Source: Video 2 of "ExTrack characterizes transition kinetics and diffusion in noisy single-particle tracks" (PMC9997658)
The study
The authors develop ExTrack, software that fits motion models to noisy tracks of single molecules and estimates the motion state of each molecule at each time point. They test it on simulated tracks and on two envelope proteins in living Escherichia coli.

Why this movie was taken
It is an example of the experimental data for RodZ, a trans-membrane protein that links cytoplasmic MreB-actin filaments to a cell-wall-inserting enzyme complex. The strain lacks the native rodZ gene and makes GFP-RodZ from an IPTG-inducible promoter (100 µM IPTG). Cells lie between an agar pad and a coverslip and are imaged by TIRF. Single panel: GFP signal in grey, with no separate cell marker. Coloured lines are TrackMate tracks, coloured by ExTrack's state probability under a two-state model (jet scale: blue = bound, red = diffusive). Magenta circles are not explained; they probably mark detected spots. Frames are 40 ms apart (25 fps), shown at 10 fps; the printed clock runs 0 to 4 s. Scale bar 1 µm.

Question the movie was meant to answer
How do individual GFP-RodZ molecules move over a few seconds, and does their motion state change along a track?

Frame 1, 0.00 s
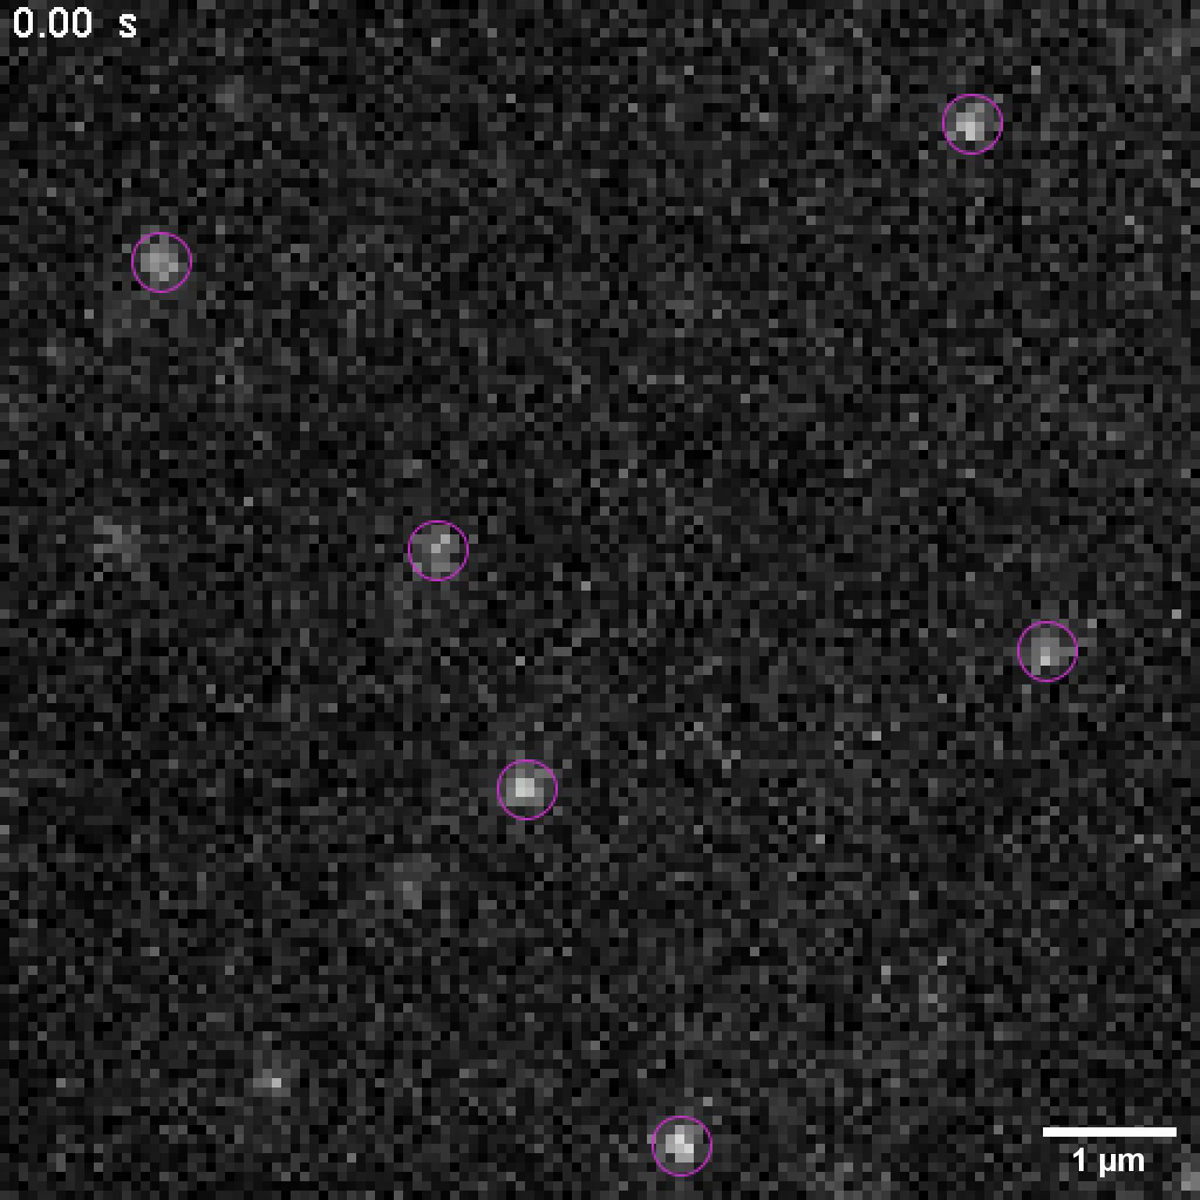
In these *E. coli* cells, RodZ spans the inner membrane and couples MreB filaments on the cytoplasmic side to the enzymes that insert new cell wall, helping to keep the cell rod-shaped. In other work, active complexes of this kind circle the cell at about 10-40 nm/s, driven by wall synthesis, while more than half of the bound PBP2 molecules, the partner synthase, stay immobile (PMC7089770). A bound RodZ molecule should therefore either stay put or creep by at most about 0.04-0.16 µm in 4 s, whereas a free one should wander through the membrane, visibly displaced within a few 40 ms frames. The experiment probes whether molecules exchange between these bound and diffusive states. Native *rodZ* is deleted, so every RodZ carries GFP, and TIRF mainly excites those in the membrane near the coverslip.

At the start, six well-separated GFP-RodZ spots are circled across about 9 µm. Each is compact and near the diffraction limit, consistent with one or a few molecules. Such sparseness probably means that much of the GFP is already bleached, since cells normally hold many RodZ copies. Fainter, uncircled patches may be molecules that are blurred by movement, out of focus or too dim to detect. Cell outlines are not visible, so spots cannot be assigned to cells. No tracks exist yet, and one frame cannot show which molecules are bound.

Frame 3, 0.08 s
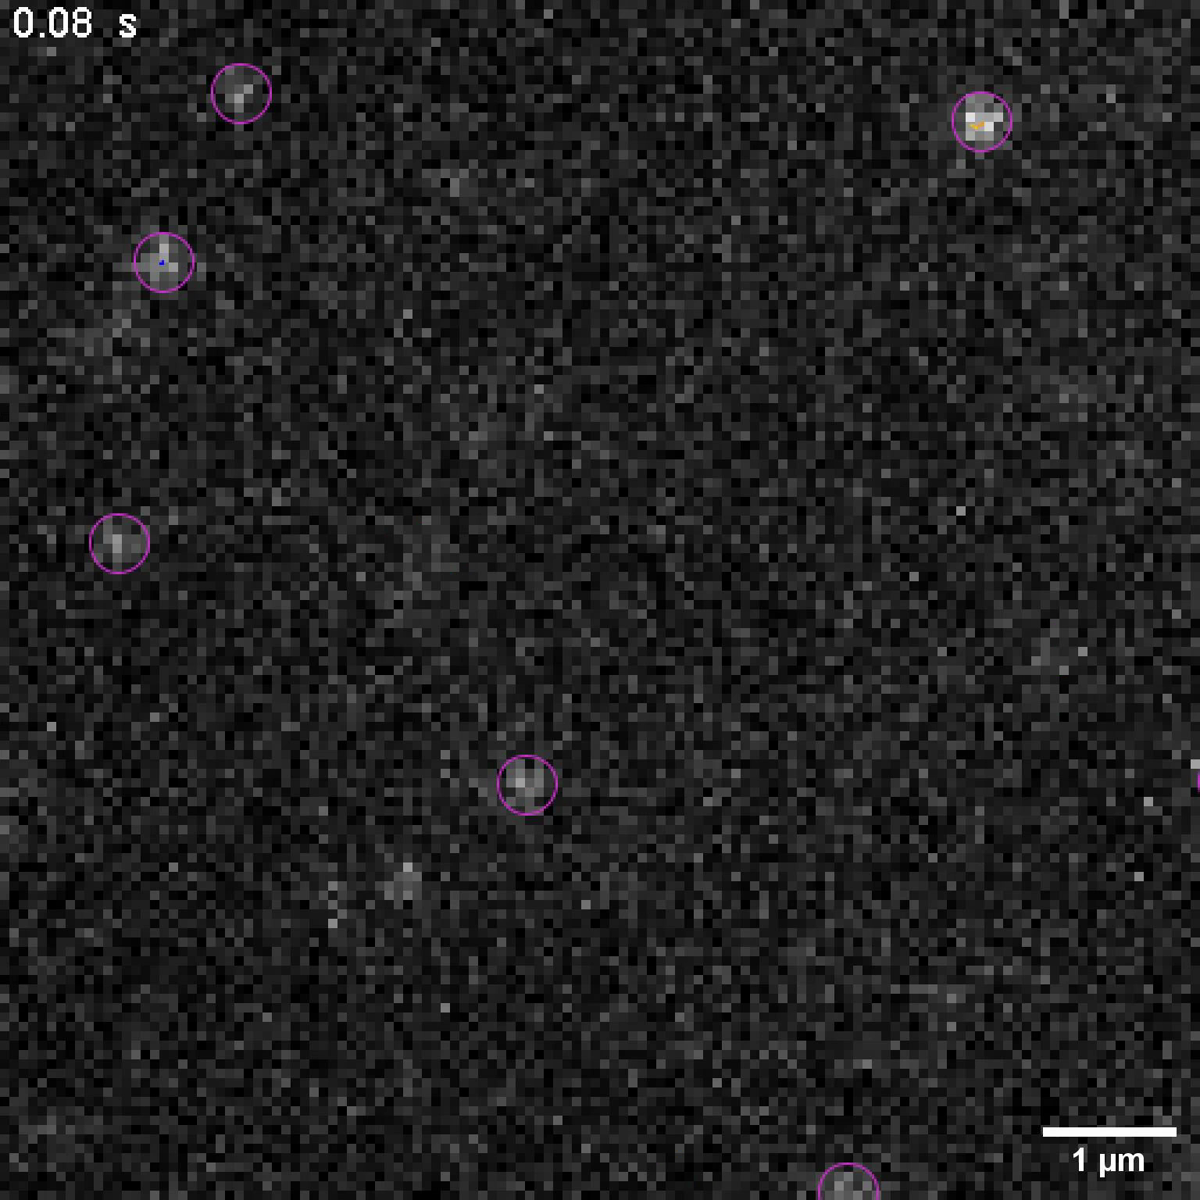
RodZ molecules already differ in mobility, though 80 ms gives only a hint. ExTrack scores the upper-right molecule as probably diffusive; it has shifted about 80 nm, mostly in the last 40 ms. It scores the upper-left one as bound, and that molecule has moved only about 25 nm, probably within localization error. This fits free wandering in the membrane versus being held in a MreB–wall-synthesis complex, but three positions cannot show what either is attached to. The score probably also draws on later positions in each track.

Two faint patches from the first frame have become detectable in place, so they were probably GFP-RodZ too dim or blurred to detect. The central molecule spread out and went undetected for one frame, then reappeared within about 30 nm, so a missed detection need not mean it left. Two other spots, at the right and the bottom, vanished by 0.04 s. Bleaching, blinking or fast diffusion could each explain that.

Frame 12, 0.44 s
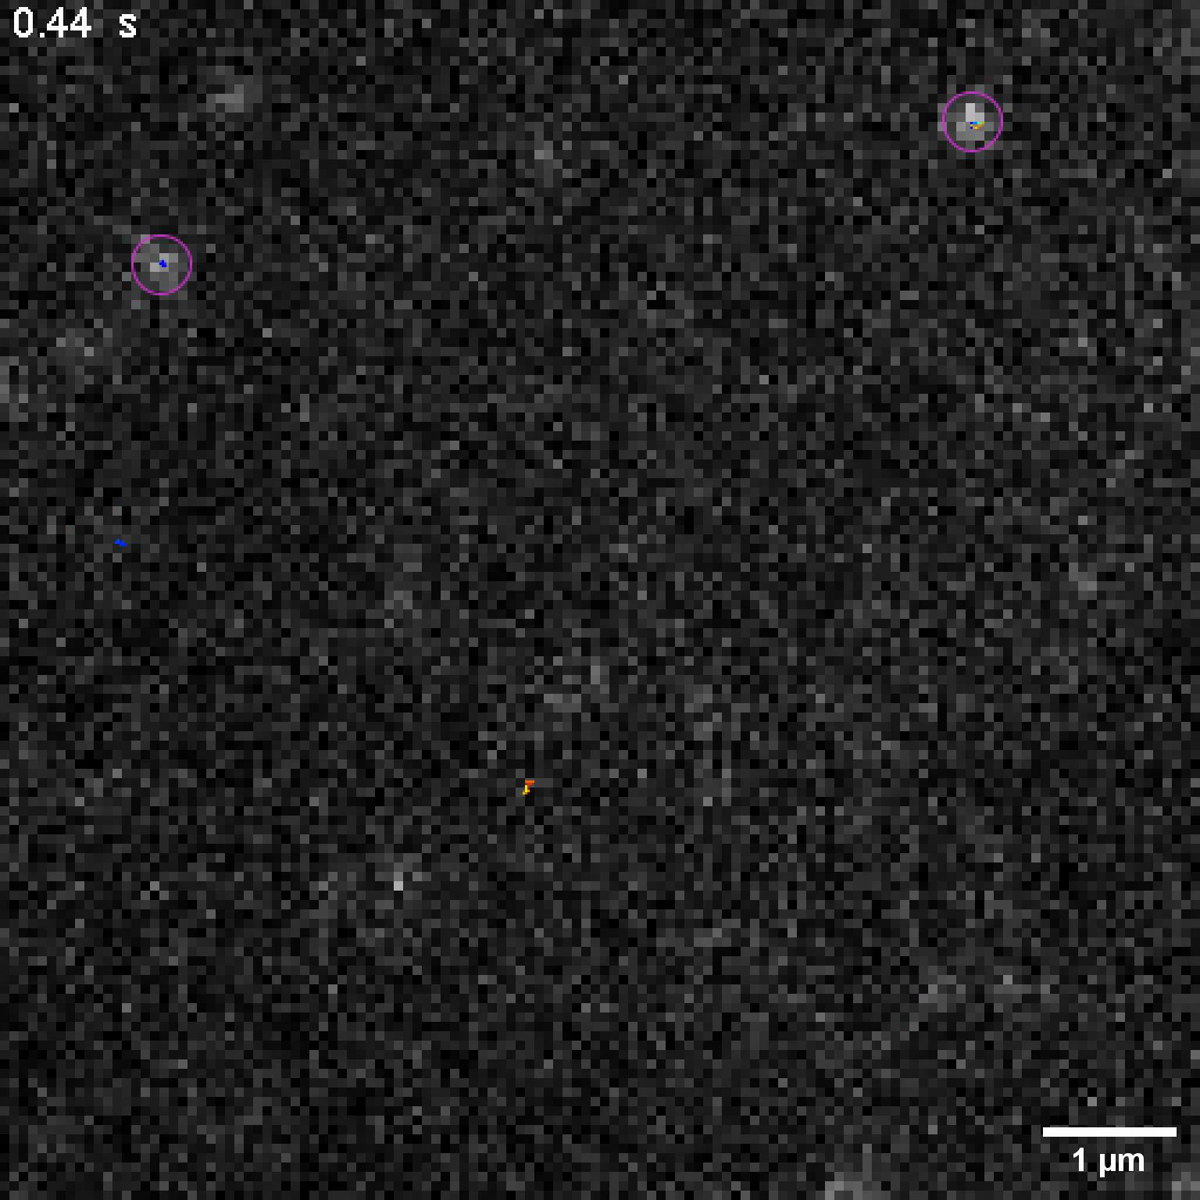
Several GFP-RodZ molecules stay confined to nearly the same patch of membrane. The upper-left one, still scored as bound, has shifted only about 20-30 nm since 0.08 s, and the one below it also stayed put until it went undetected at 0.44 s. This fits attachment to a slow MreB-wall-synthesis complex, whose expected drift over this interval, only about 10 nm, would be hidden by localization error.

The upper-right molecule's track now includes a bound-scored stretch alongside the earlier diffusive one, suggesting that it may have been captured. However, it has stayed within roughly 100 nm, so my earlier "free wandering" was too strong. The central molecule's score became more diffusive, yet it too stayed local, perhaps in a loose or constrained state.

The central molecule was bright at 0.32 s but absent by 0.40 s, consistent with bleaching, blinking or escape. Other spots were detected only intermittently, so the linked tracks probably underrepresent fast, blurred molecules.

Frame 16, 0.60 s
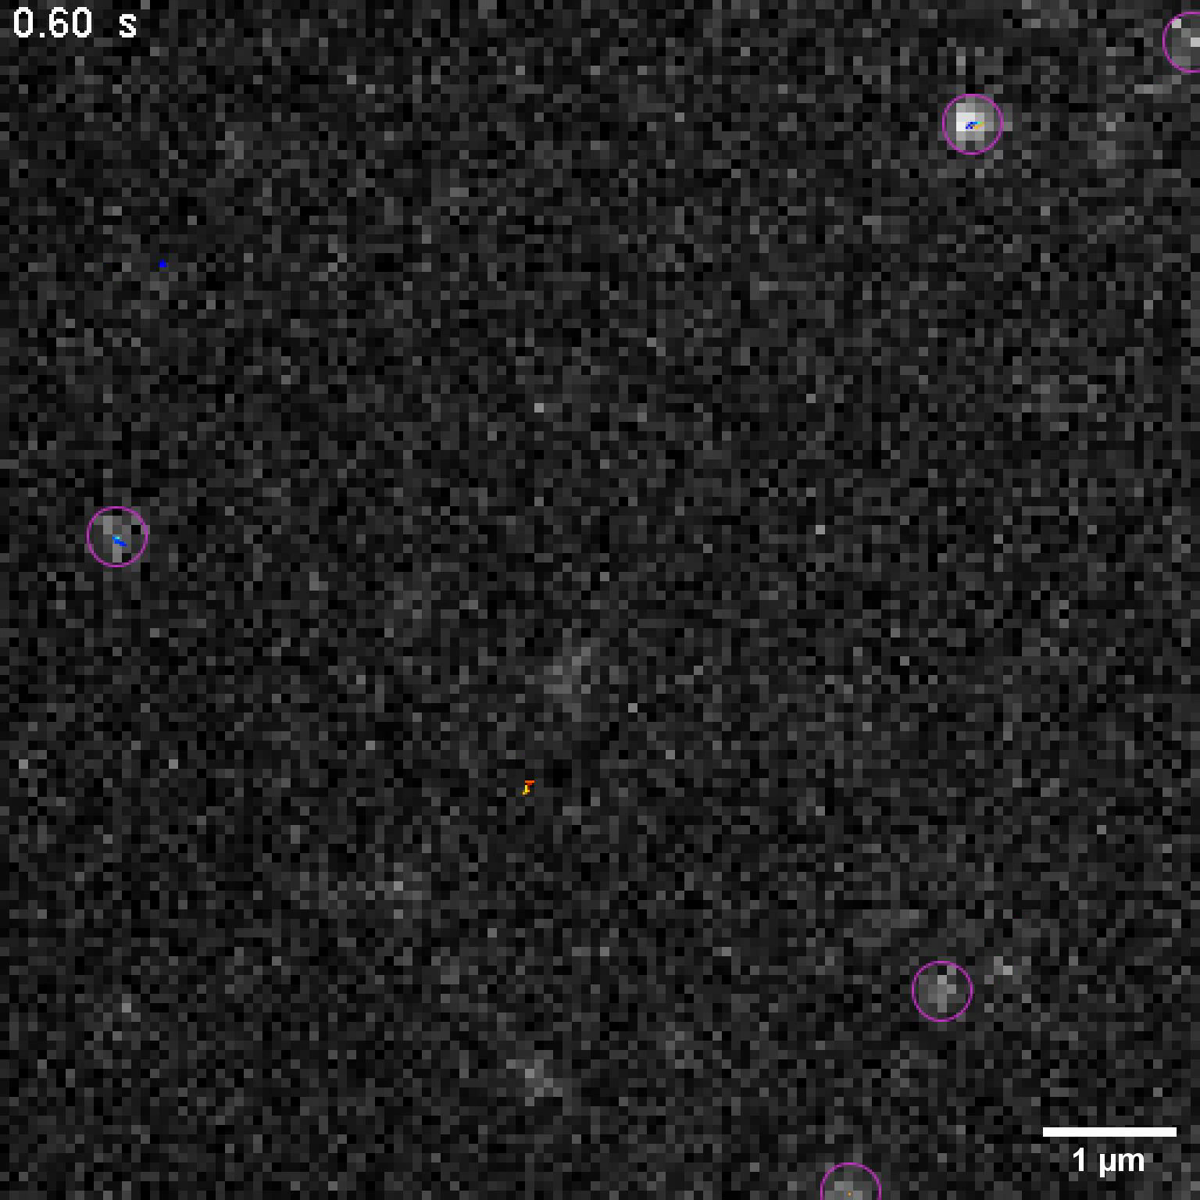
The longest-followed RodZ molecules remain held in place, and the losses of signal here look more like missed or ended fluorescence than release. The left molecule that went undetected at 0.44 s was back at 0.48 s and stayed within about 50-60 nm, still scored mostly bound, so its gap was not an escape. The upper-right one likewise dropped out at 0.52 s, then returned by 0.56 s within about 50 nm of its 0.44 s position and was about 20 nm from it at 0.60 s, now scored bound, which strengthens the case that it is anchored. Its brightening at 0.60 s could be fluctuation, sharper focus or a second GFP-RodZ.

The upper-left molecule stayed bound-scored and fixed to its last detection at 0.52 s, was fainter at 0.56 s and gone by 0.60 s. Bleaching is likely, though unbinding followed by fast diffusion is possible.

At lower right, detection switches between patches about 0.5 µm apart. Both were faintly visible throughout, so these are probably two slow molecules flickering around the detection threshold, not one leaping.

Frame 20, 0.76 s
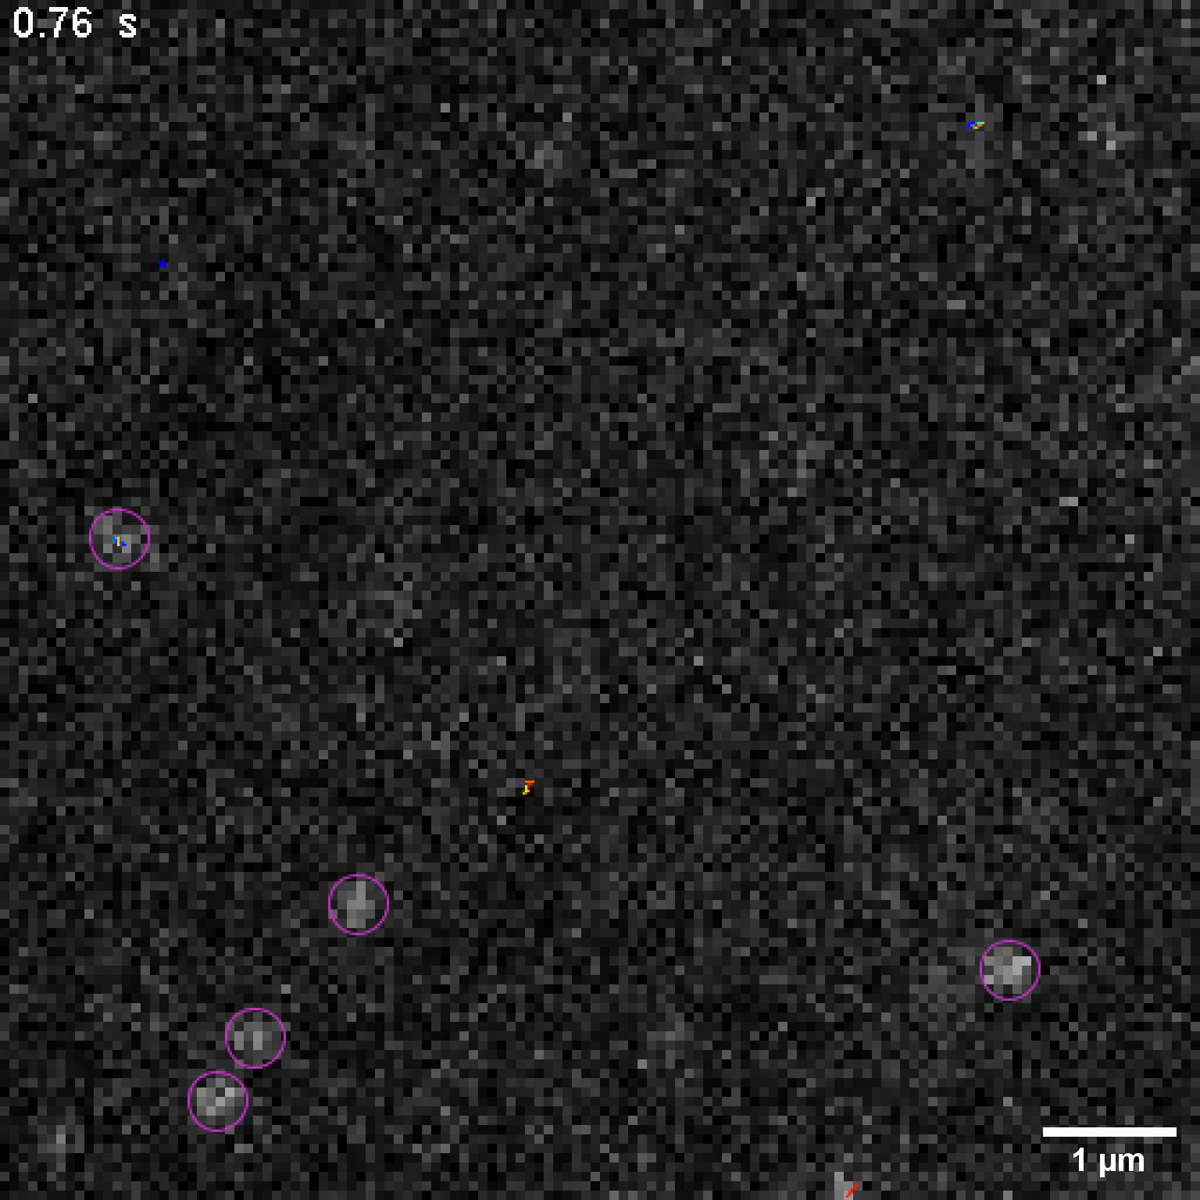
Some RodZ molecules remain held at fixed sites, while others appear too briefly to follow. The left molecule is still mostly bound-scored and within a few tens of nanometres of its 0.60 s position. The upper-right one kept its place through brightness swings, then went dark between 0.72 s, when it was bright, and 0.76 s. Bleaching or blinking is likelier than release, though rapid unbinding remains possible. At lower right, both spots were visible together at 0.64 and 0.68 s, which supports two molecules rather than one leaping.

The molecule at the bottom edge is the clearest diffusive-scored case, shifting roughly 100 nm between frames, but its cut-off image makes those positions unreliable.

Three spots became detectable at lower left at 0.76 s. One lies about 0.36 µm from a patch seen at 0.60-0.72 s. It could be that molecule after release, or simply another RodZ; no track links them.

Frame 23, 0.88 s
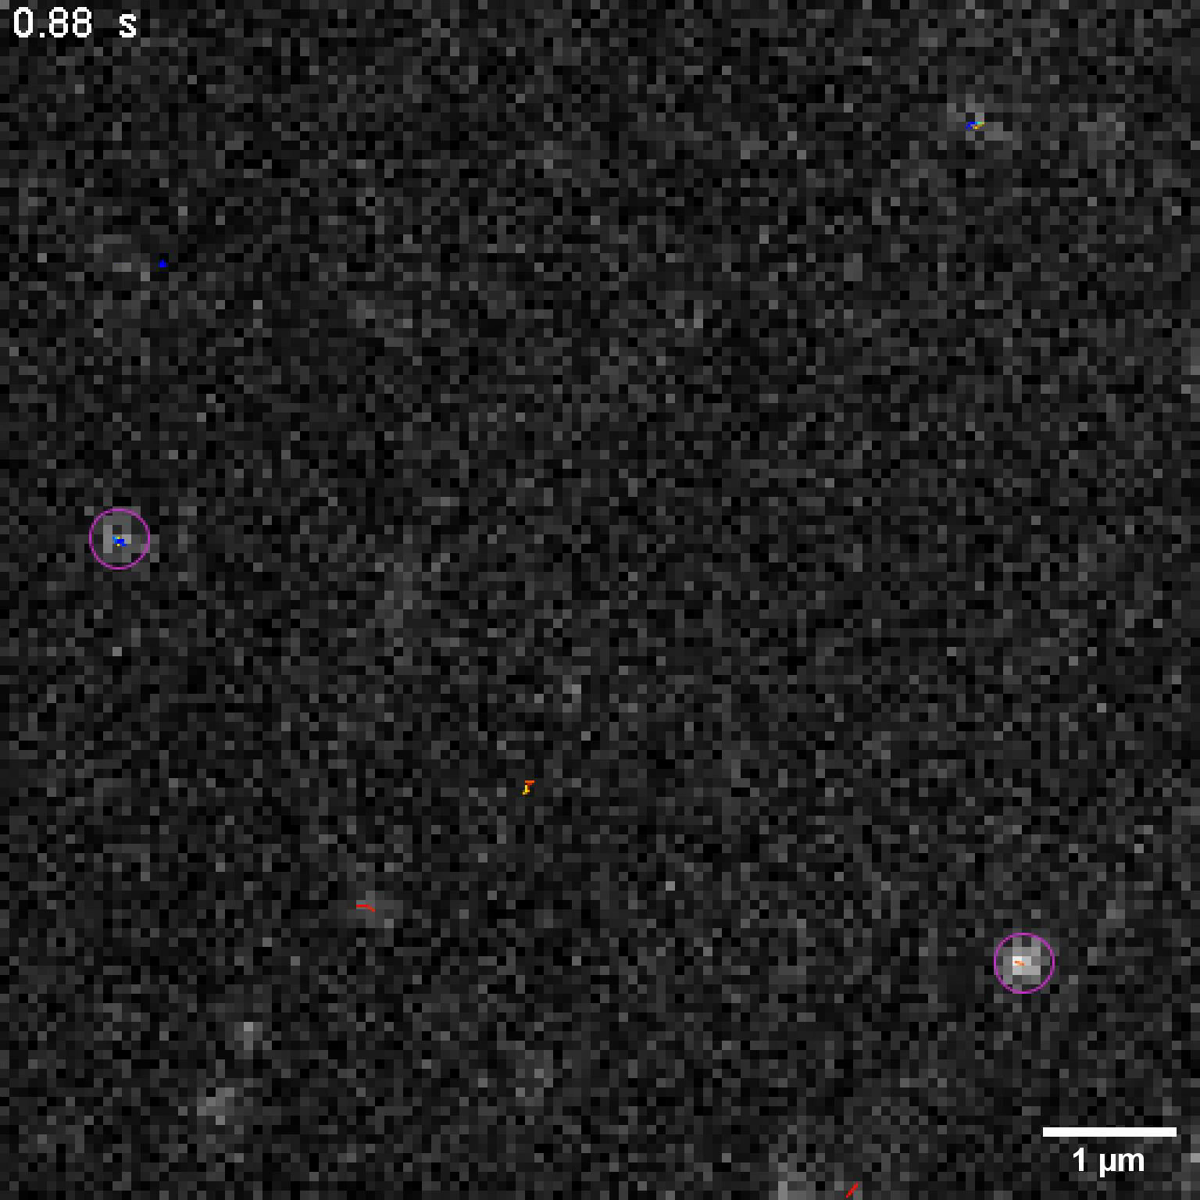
RodZ molecules here span firm anchoring and modest local movement. The left molecule keeps its site to within about 20 nm and is scored bound throughout its latest track, as expected for one held by the MreB-wall-synthesis machinery, although no MreB is seen.

By contrast, the uppermost of the three lower-left molecules shifts about 50-70 nm per frame in roughly one direction, brightens until 0.84 s, then fades to a faint haze by 0.88 s. ExTrack scores it diffusive, but three positions cannot separate slow diffusion from loose tethering plus localization error. Bleaching, blinking or faster motion could explain the fading. The two molecules below it lost detection by 0.80 s yet remain as faint patches nearby, so they probably dimmed rather than left.

The lower-right molecule ends about 120 nm from its 0.76 s position, and its new track leans diffusive. Faint signal has returned at the upper-right molecule's site, favouring blinking there over release.

